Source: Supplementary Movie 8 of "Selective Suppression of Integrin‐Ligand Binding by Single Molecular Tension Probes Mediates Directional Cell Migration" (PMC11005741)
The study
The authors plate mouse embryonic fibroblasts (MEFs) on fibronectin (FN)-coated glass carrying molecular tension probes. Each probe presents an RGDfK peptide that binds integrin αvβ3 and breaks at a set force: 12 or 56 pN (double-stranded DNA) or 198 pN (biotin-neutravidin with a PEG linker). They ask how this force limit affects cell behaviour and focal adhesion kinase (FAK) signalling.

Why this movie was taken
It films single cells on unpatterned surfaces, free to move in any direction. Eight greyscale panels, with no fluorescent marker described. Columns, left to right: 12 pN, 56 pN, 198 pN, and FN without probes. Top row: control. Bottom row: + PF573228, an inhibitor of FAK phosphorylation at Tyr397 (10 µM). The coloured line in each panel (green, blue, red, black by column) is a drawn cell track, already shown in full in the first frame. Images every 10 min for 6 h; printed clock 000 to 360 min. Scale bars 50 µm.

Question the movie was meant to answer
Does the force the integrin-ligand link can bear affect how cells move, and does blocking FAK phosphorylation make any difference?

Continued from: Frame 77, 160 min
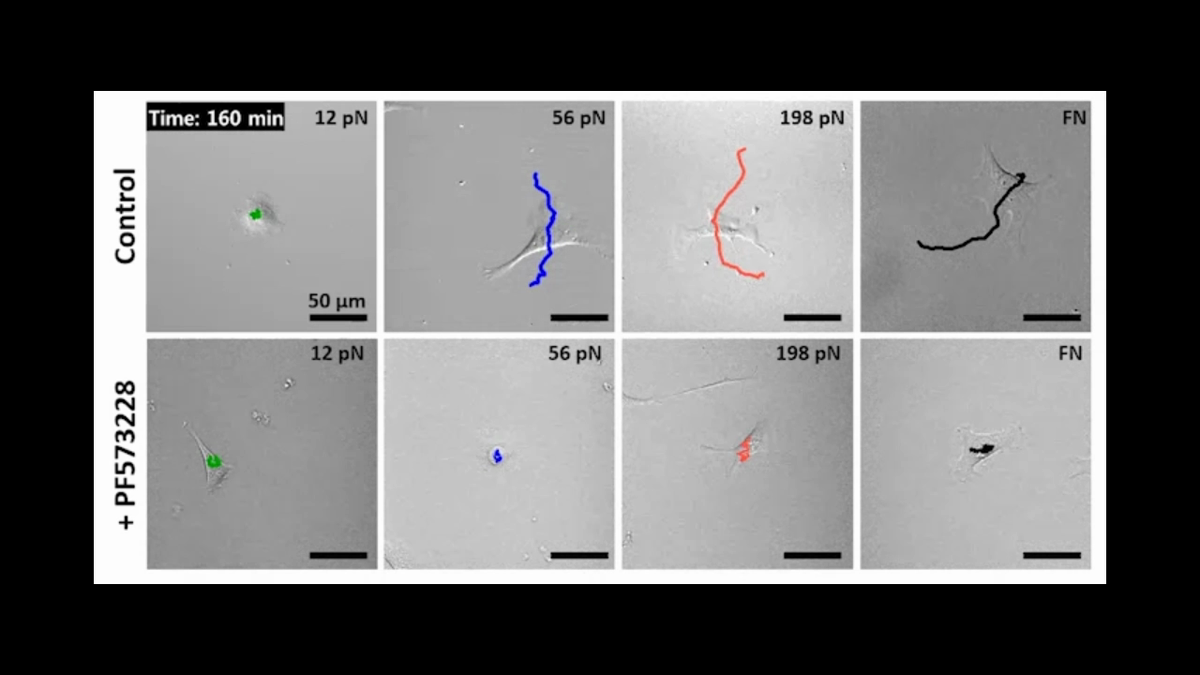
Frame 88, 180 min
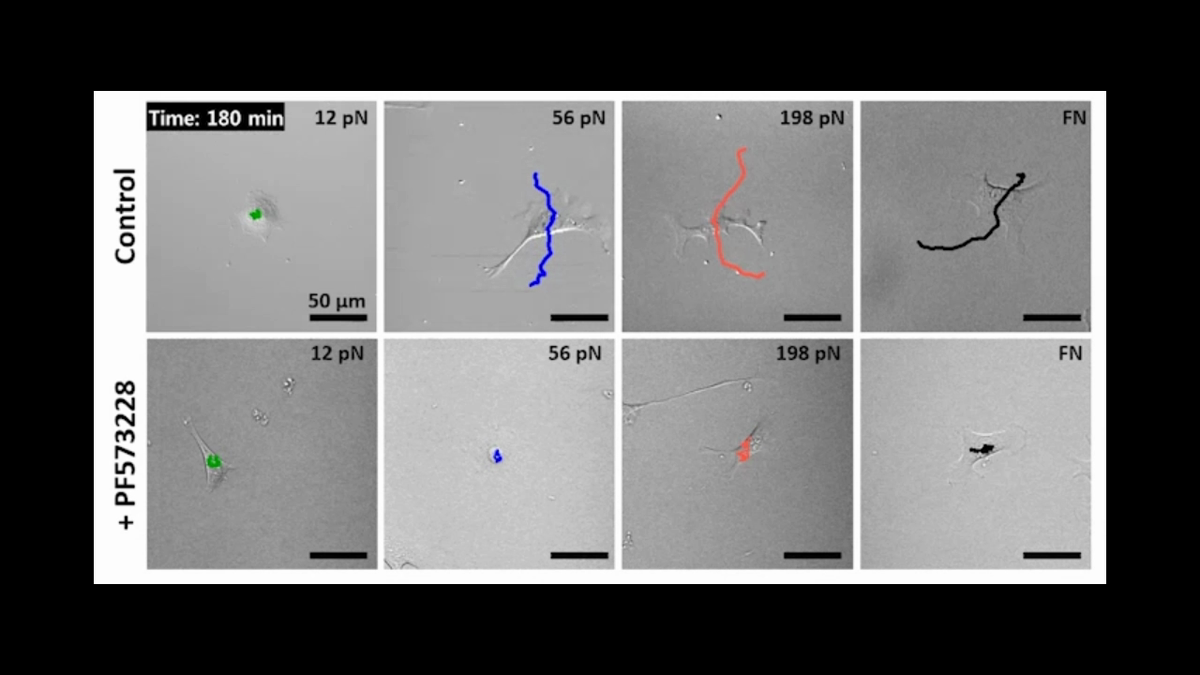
The untreated 56 pN fibroblast is now travelling as a front with a rear. Its arc advances about 12 µm in 20 min behind a ruffled lamella, and its body lies roughly 50 µm from where it began, about half its eventual distance. Contraction along the arc probably lifts the rear between its two anchored arms while actin extends the front.

The FN cell is moving too. It pulls in a spike roughly 25 µm long, probably clearing an anchor that held it back, and its nucleus shifts about 14 µm along the track ahead of a concave rear edge. The 198 pN cell lags behind. It has become two opposed fans joined by a curved bridge, probably a tug-of-war in which firm adhesions on each side balance the contraction. One fan has spread to where the isolated bead lay, and the bead no longer stands apart, so the cell has probably taken it back. The two remnants it had been hauling in no longer move.

The untreated 12 pN cell keeps a thin lamella about 40 to 45 µm across around a stationary body. The tracked inhibited cells also keep their positions, still attached but not converting protrusion into travel.

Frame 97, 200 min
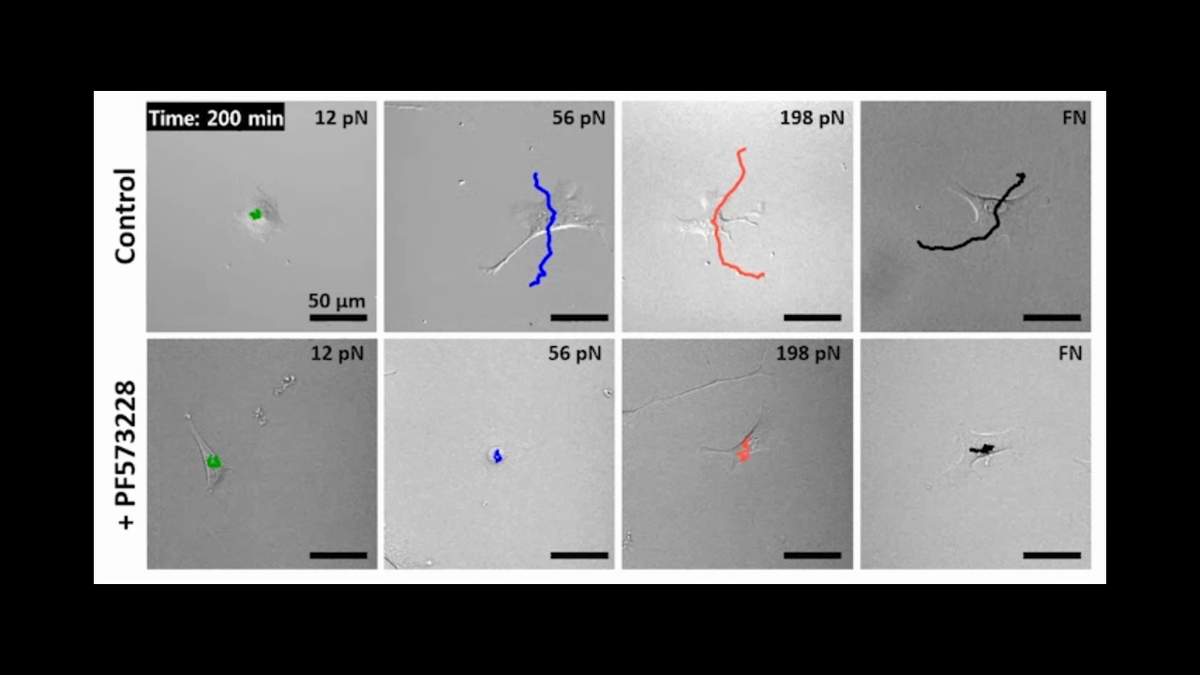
The untreated 198 pN fibroblast is breaking its tug-of-war. By 190 min the fan on one arm has collapsed into a thin, forked process, and the opposite fan has narrowed. A faint lobe then opens between them, along the outbound part of the track. Contraction probably pulled the losing adhesions free, letting actin build a front at right angles to the old axis, although brightening at 200 min exaggerates that lobe. The two remnants it hauled in earlier stay where they came to rest, so the cell has lost its hold on them.

The untreated FN cell draws a smooth, concave edge between a new long arm and its lower lamella, on the side its track will follow, so it is probably now pulling on fresh anchors there. Its body moves on by about 10 µm, its rear edge spanning two arms. The 56 pN cell keeps its arc and leading lamella but almost stops. The 12 pN cell stays spread and in place.

With FAK inhibited, the tracked cells stay in place. The untracked 198 pN neighbour splits its tip into fine branches: it still protrudes, without clear body movement.

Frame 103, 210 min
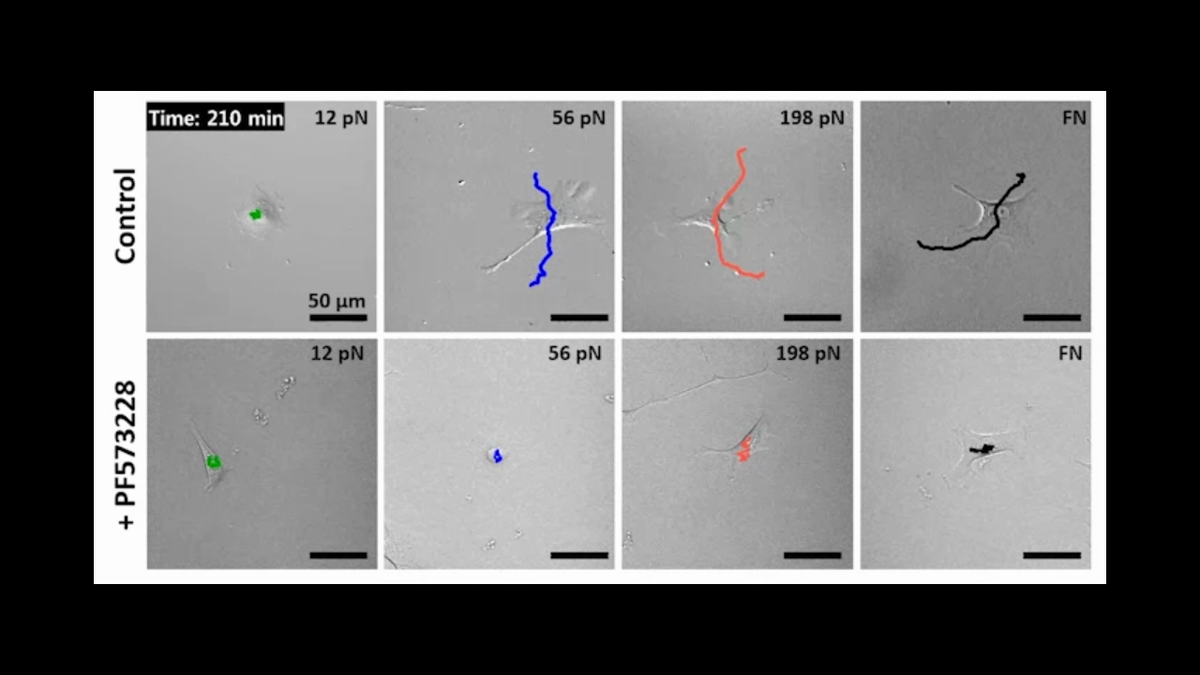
The untreated 198 pN fibroblast is now losing the attachment at the front that lost the tug-of-war. Its forked arm has thinned into a beaded strand, while the clump at the far end stays out near where the tip was. Contraction probably drained cytoplasm back toward the body while adhesions under the tip held. The panel has darkened, so bright glare is not hiding a link this time, but the strand may not be fully broken. The opposite fan narrows to a point with a faint edge beyond it, perhaps thin lamella still joined to the arm. The lobe I expected to become the new front stays small, so this is rear clearance on several sides, not yet travel.

With FAK inhibited, the untracked 198 pN neighbour extends a tip branch about 15 µm and shows a new side branch, though better contrast may help. Fine protrusion therefore persists without body movement. The 56 pN cell keeps its taut arc, while the FN cell's body edges on by a few micrometres and its side margin tightens into a strong curve. The untreated 12 pN cell stays spread, with a thin lamella and no displacement.

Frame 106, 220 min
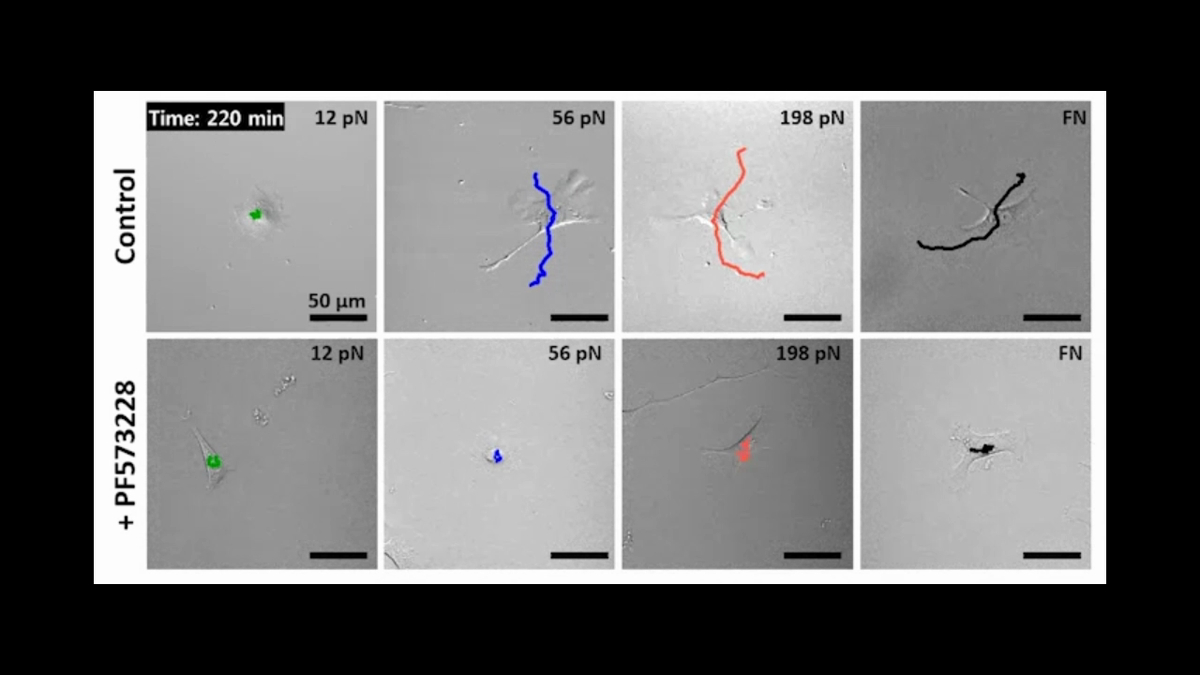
The untreated 198 pN fibroblast appears to be opening another front before it has settled its old ones. A short spike becomes a straight process ending in a faint fan, about 25 µm beyond its earlier tip and roughly opposite the small lobe I had expected to lead. Actin is probably spreading a thin lamella from fresh adhesions there. That is fast for one imaging step, and the brighter panel may reveal lamella already present, so the fan needs confirming.

Meanwhile the arm that had narrowed to a point is drawn out into a thread reaching a faint, still-attached tip. The beaded strand is barely traceable beside the body while its far clump stays fixed, consistent with continued drainage or breakage. The body itself has hardly moved.

The FN cell's side arm thins to a thread with a thickened tip, so it too is draining an arm whose end holds. The 56 pN cell keeps its taut arc and ruffled lamella, and the untreated 12 pN and tracked inhibited cells stay in place.

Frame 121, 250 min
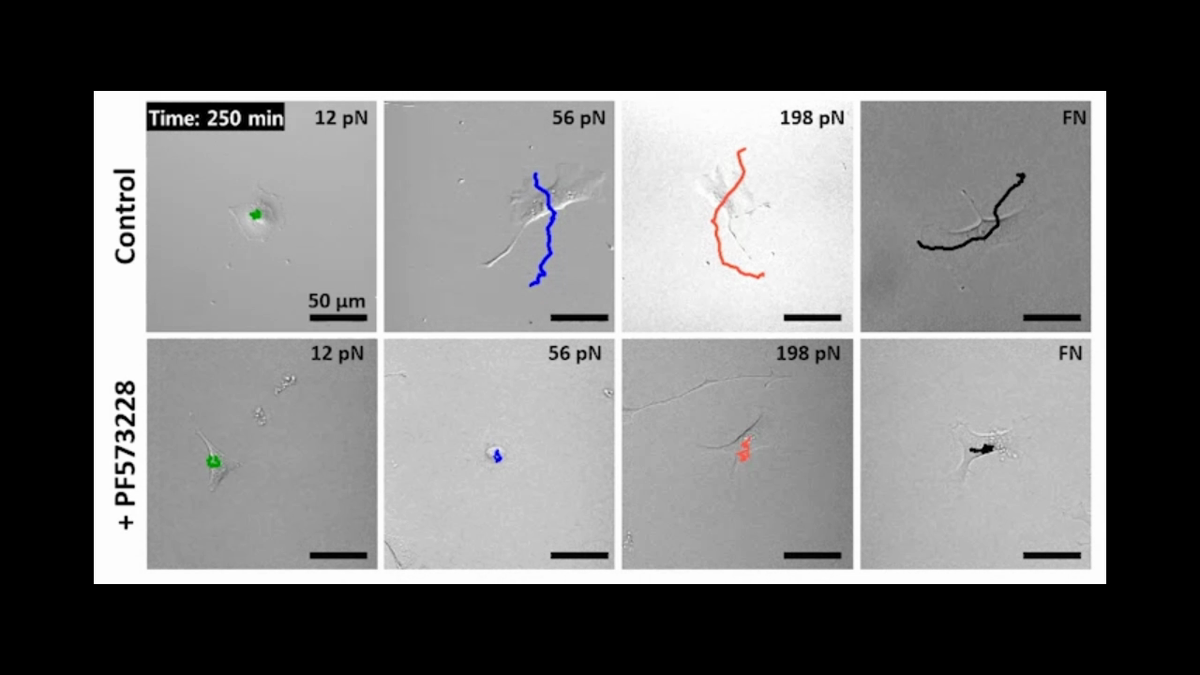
The untreated 198 pN fibroblast finally turns release into travel. At 230 min its two opposed arms are still held, though the fan I was unsure of has narrowed to a rod. By 240 min one arm has pulled back to a short lobe and the other is a thin thread. By 250 min a broad lamella opens along the outbound track and the body has followed by roughly 15 µm. Once the competing anchors yielded, actin assembly probably concentrated at one front while contraction drew the body after it. The beaded strand to the fixed clump is still traceable, so it had not clearly broken.

The untreated 56 pN cell shifts its lamella to one side, and its taut rear edge advances about 15 µm. One of its old rear arms, a beaded thread at 220 min, no longer joins the body by 240 min, which may have freed that side. The FN cell's body moves on by nearly 20 µm while the tip of its thinned side arm stays pinned. The untreated 12 pN cell flattens further, to about 50 µm with pointed corners, but stays put, so spreading alone does not move it.

With FAK inhibited, the 198 pN cell extends another process and the FN cell keeps taut, concave sides with a long arm, without clear net travel; the roughness along its margin is granular material lying on it.

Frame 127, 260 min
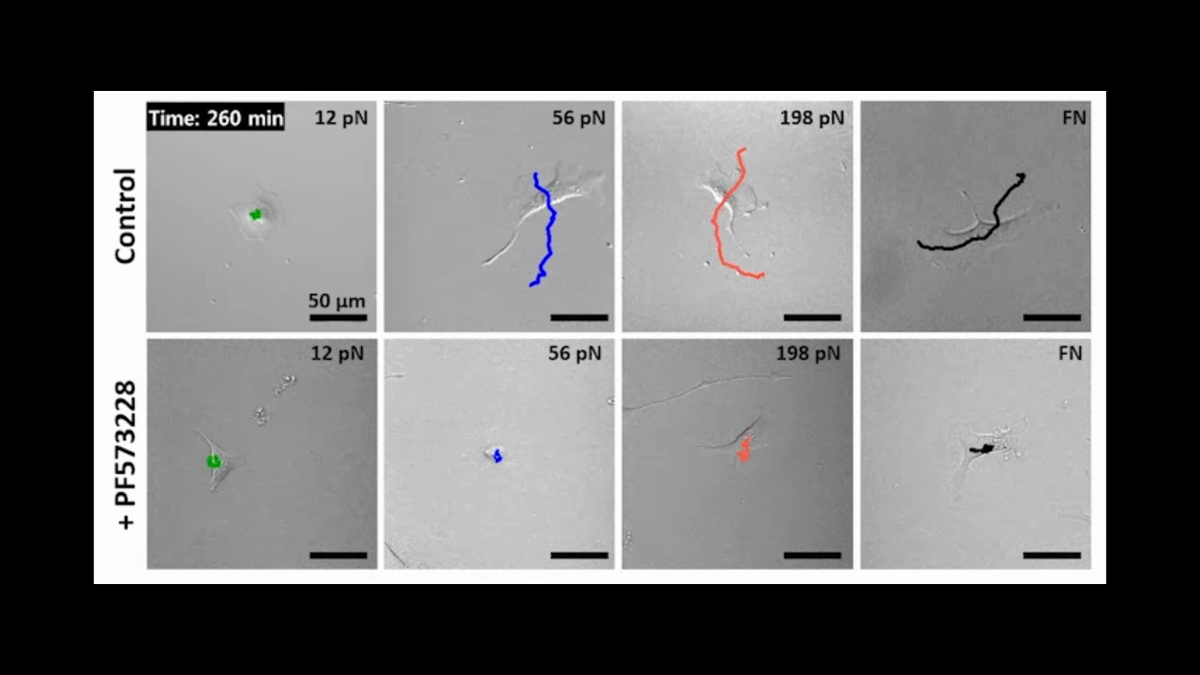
The untreated 198 pN fibroblast pauses after its forward shift, with rear and side anchors still holding. Its leading lamella and side foot keep their positions, and the rear strand now shows as a continuous tapered tail ending at the same point, thick near the body and fine toward its tip. That tail is probably under contractile tension, so movement will likely have to wait until it lets go.

The untreated FN cell keeps moving, its nucleus and rear edge advancing about 5 µm along the track. The thread to its pinned side arm is stretched thin, while a broad, smooth rear edge now spans two other arms. It is probably clearing this last side anchor as the body slides past. The 56 pN arc advances about 6 µm. The 12 pN cell stays spread without displacement.

With FAK inhibited, the untracked 198 pN neighbour loses a short side branch near its tip, the 12 pN cell turns more triangular, and the rounded 56 pN cell grows a small point. These protrusions come and go without net travel.

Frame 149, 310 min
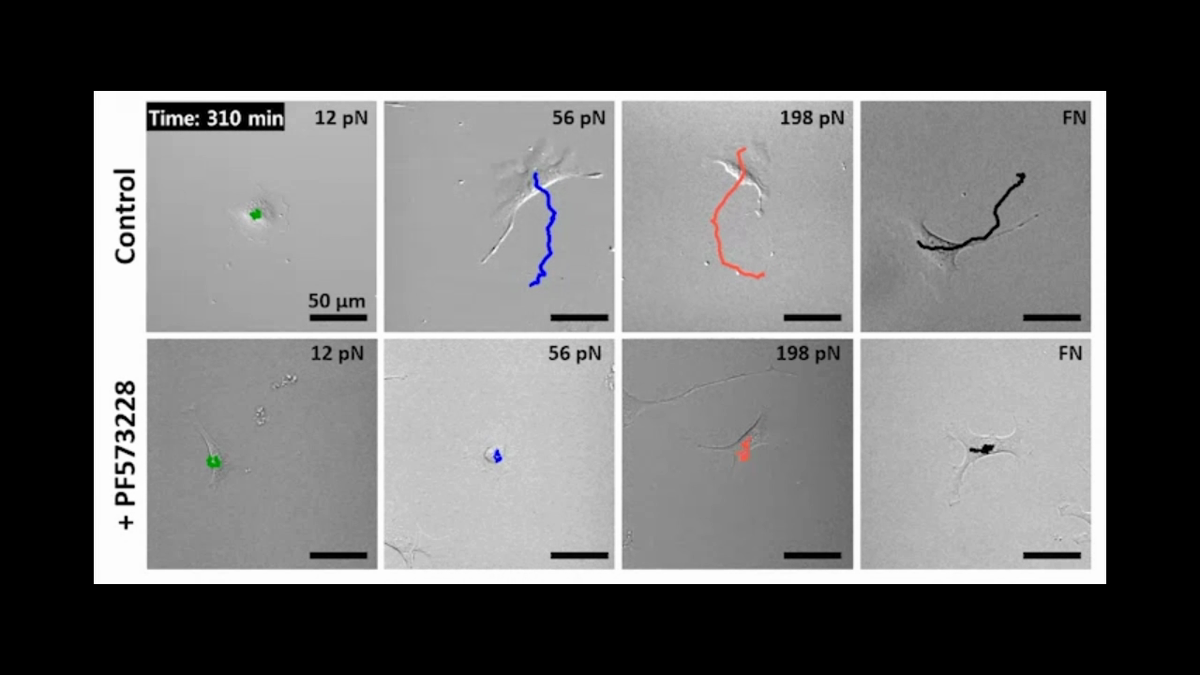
The untreated FN and 198 pN fibroblasts now turn held protrusions into faster travel. The FN cell's body shifts roughly 40 to 45 µm along its track, speeding up after 280 min, and spreads a fan ahead while trailing a long thin tail. The thread to its side arm is gone by 270 min, leaving a bead that stays exactly where the tip was held, so membrane probably tore there while the adhesion kept its grip. The 198 pN cell's tail breaks up by 270 to 280 min: one piece ends up trailing behind the body, while the rest disappears. Its body then advances about 20 µm behind a taut rear arc, which fits the idea that the tail was holding it back.

The 56 pN cell's arc follows its lamella by about 15 µm, and a new straight arm draws out on one side of its rear. The untreated 12 pN cell keeps its thin lamella, about 50 µm across, without displacement.

With FAK inhibited, the tracked cells reshape in place. The FN cell holds taut, concave edges between several long arms, so it is probably contracting against firm anchors in many directions at once. The untracked 198 pN neighbour's broad region shows at the edge of view, although its tip stays put.

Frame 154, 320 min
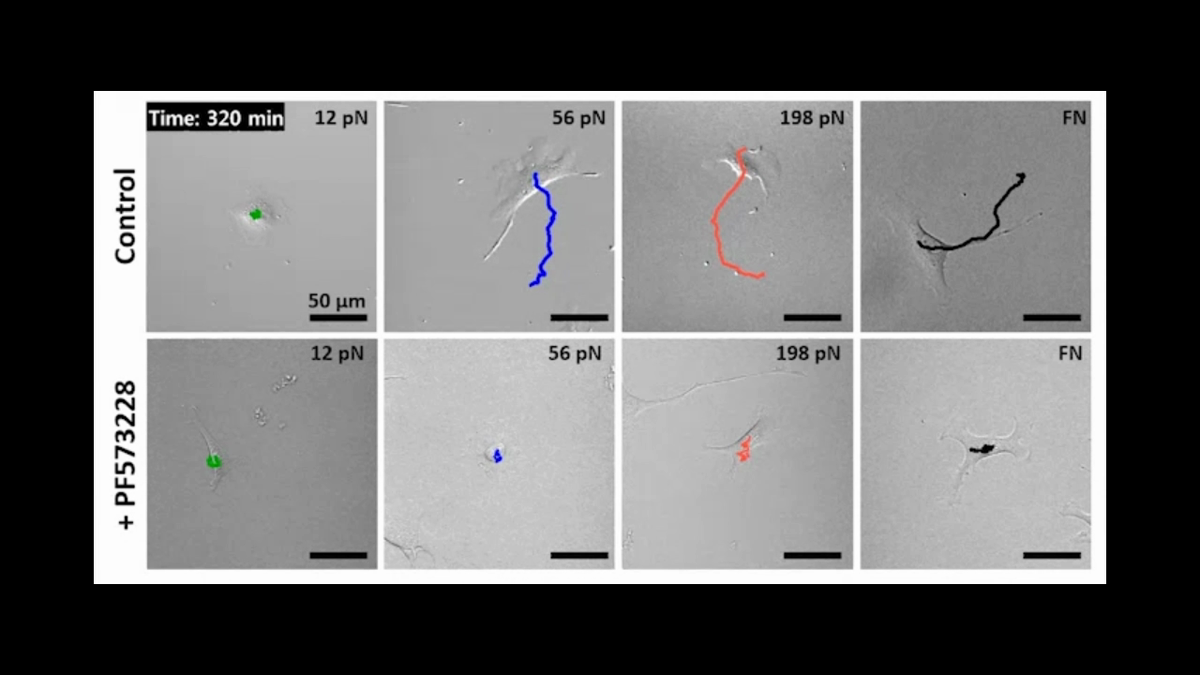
The untreated fibroblasts on stronger links are still clearing their rears to keep moving. The 198 pN cell's trailing end pulls in by roughly 15 µm, leaving small specks where it had reached, while its lamella stays ahead around the end of the track. Contraction probably freed or tore the last rear adhesions, as in its earlier cycles. The FN cell narrows its fan and draws out a pointed corner to one side. Its long tail still reaches back along the path but looks thinner and beaded, as expected when cytoplasm drains out of a stretched process whose tip holds.

The 56 pN cell's two arm tips shorten by only about 5 µm each and its arc holds, so its rear ends yield slowly. The untreated 12 pN cell keeps its thin, broad lamella in place.

With FAK inhibited, the tracked cells hold position. The 198 pN cell's side arm may shorten slightly, but its panel has brightened. Its untracked neighbour extends its tip perhaps 8 µm while its broad region stays put, so the arm is lengthening without carrying the body.

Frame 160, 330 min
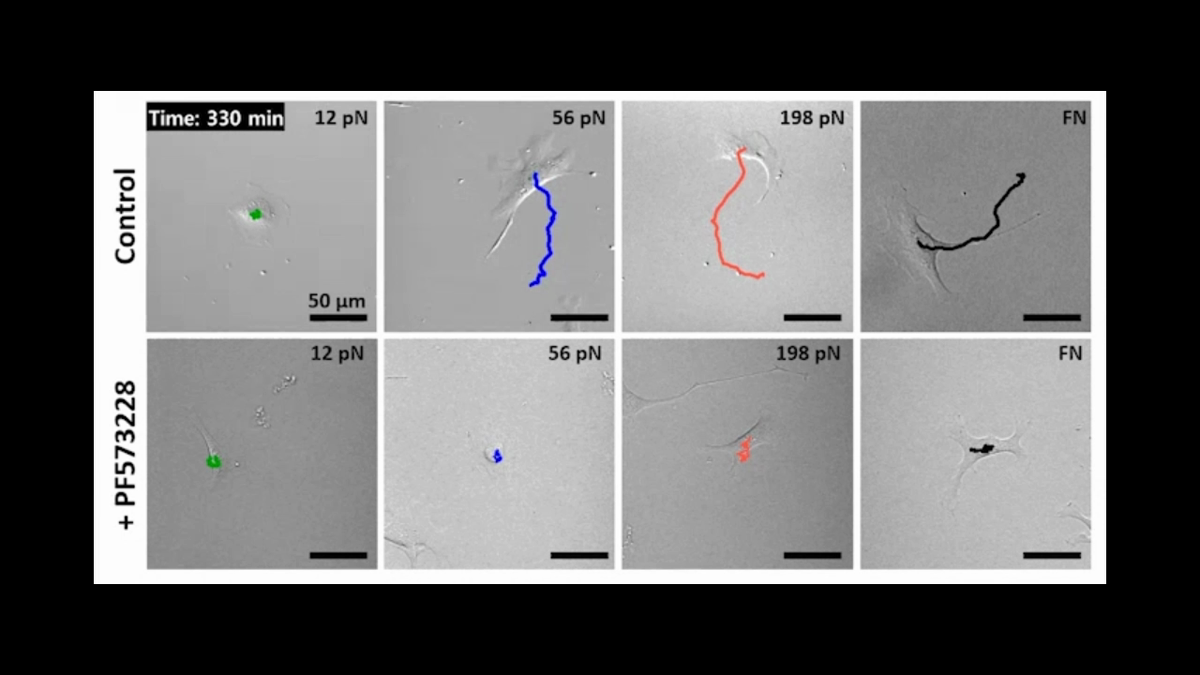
The untreated 56 pN fibroblast is draining one of the two anchors that stretched its rear. Within a single imaging step the arm on one side collapses from a thick rod to a fine thread, leaving a rounded bead at its end. The bead lies only about 4 µm in from where the rod's tip had been and stays joined to the body, so the anchor has not clearly failed. Cytoplasm and membrane have probably been pulled out of the arm while the tip's adhesions largely held. The opposite arm still holds and the cell body hardly moves.

The untreated 198 pN cell rounds its rear into a smooth, taut crescent ending in a thin tail, with lamella outside the curve. Its tail reaches several micrometres farther toward the specks left earlier, which are no longer separate, so perhaps they were never fully cut off from the cell. The untreated FN cell broadens its fan ahead while its thin tail remains.

The untreated 12 pN cell stays spread and in place. With FAK inhibited, tracked cells remain in place, while the 198 pN neighbour's tip kinks or forks without clear body advance.

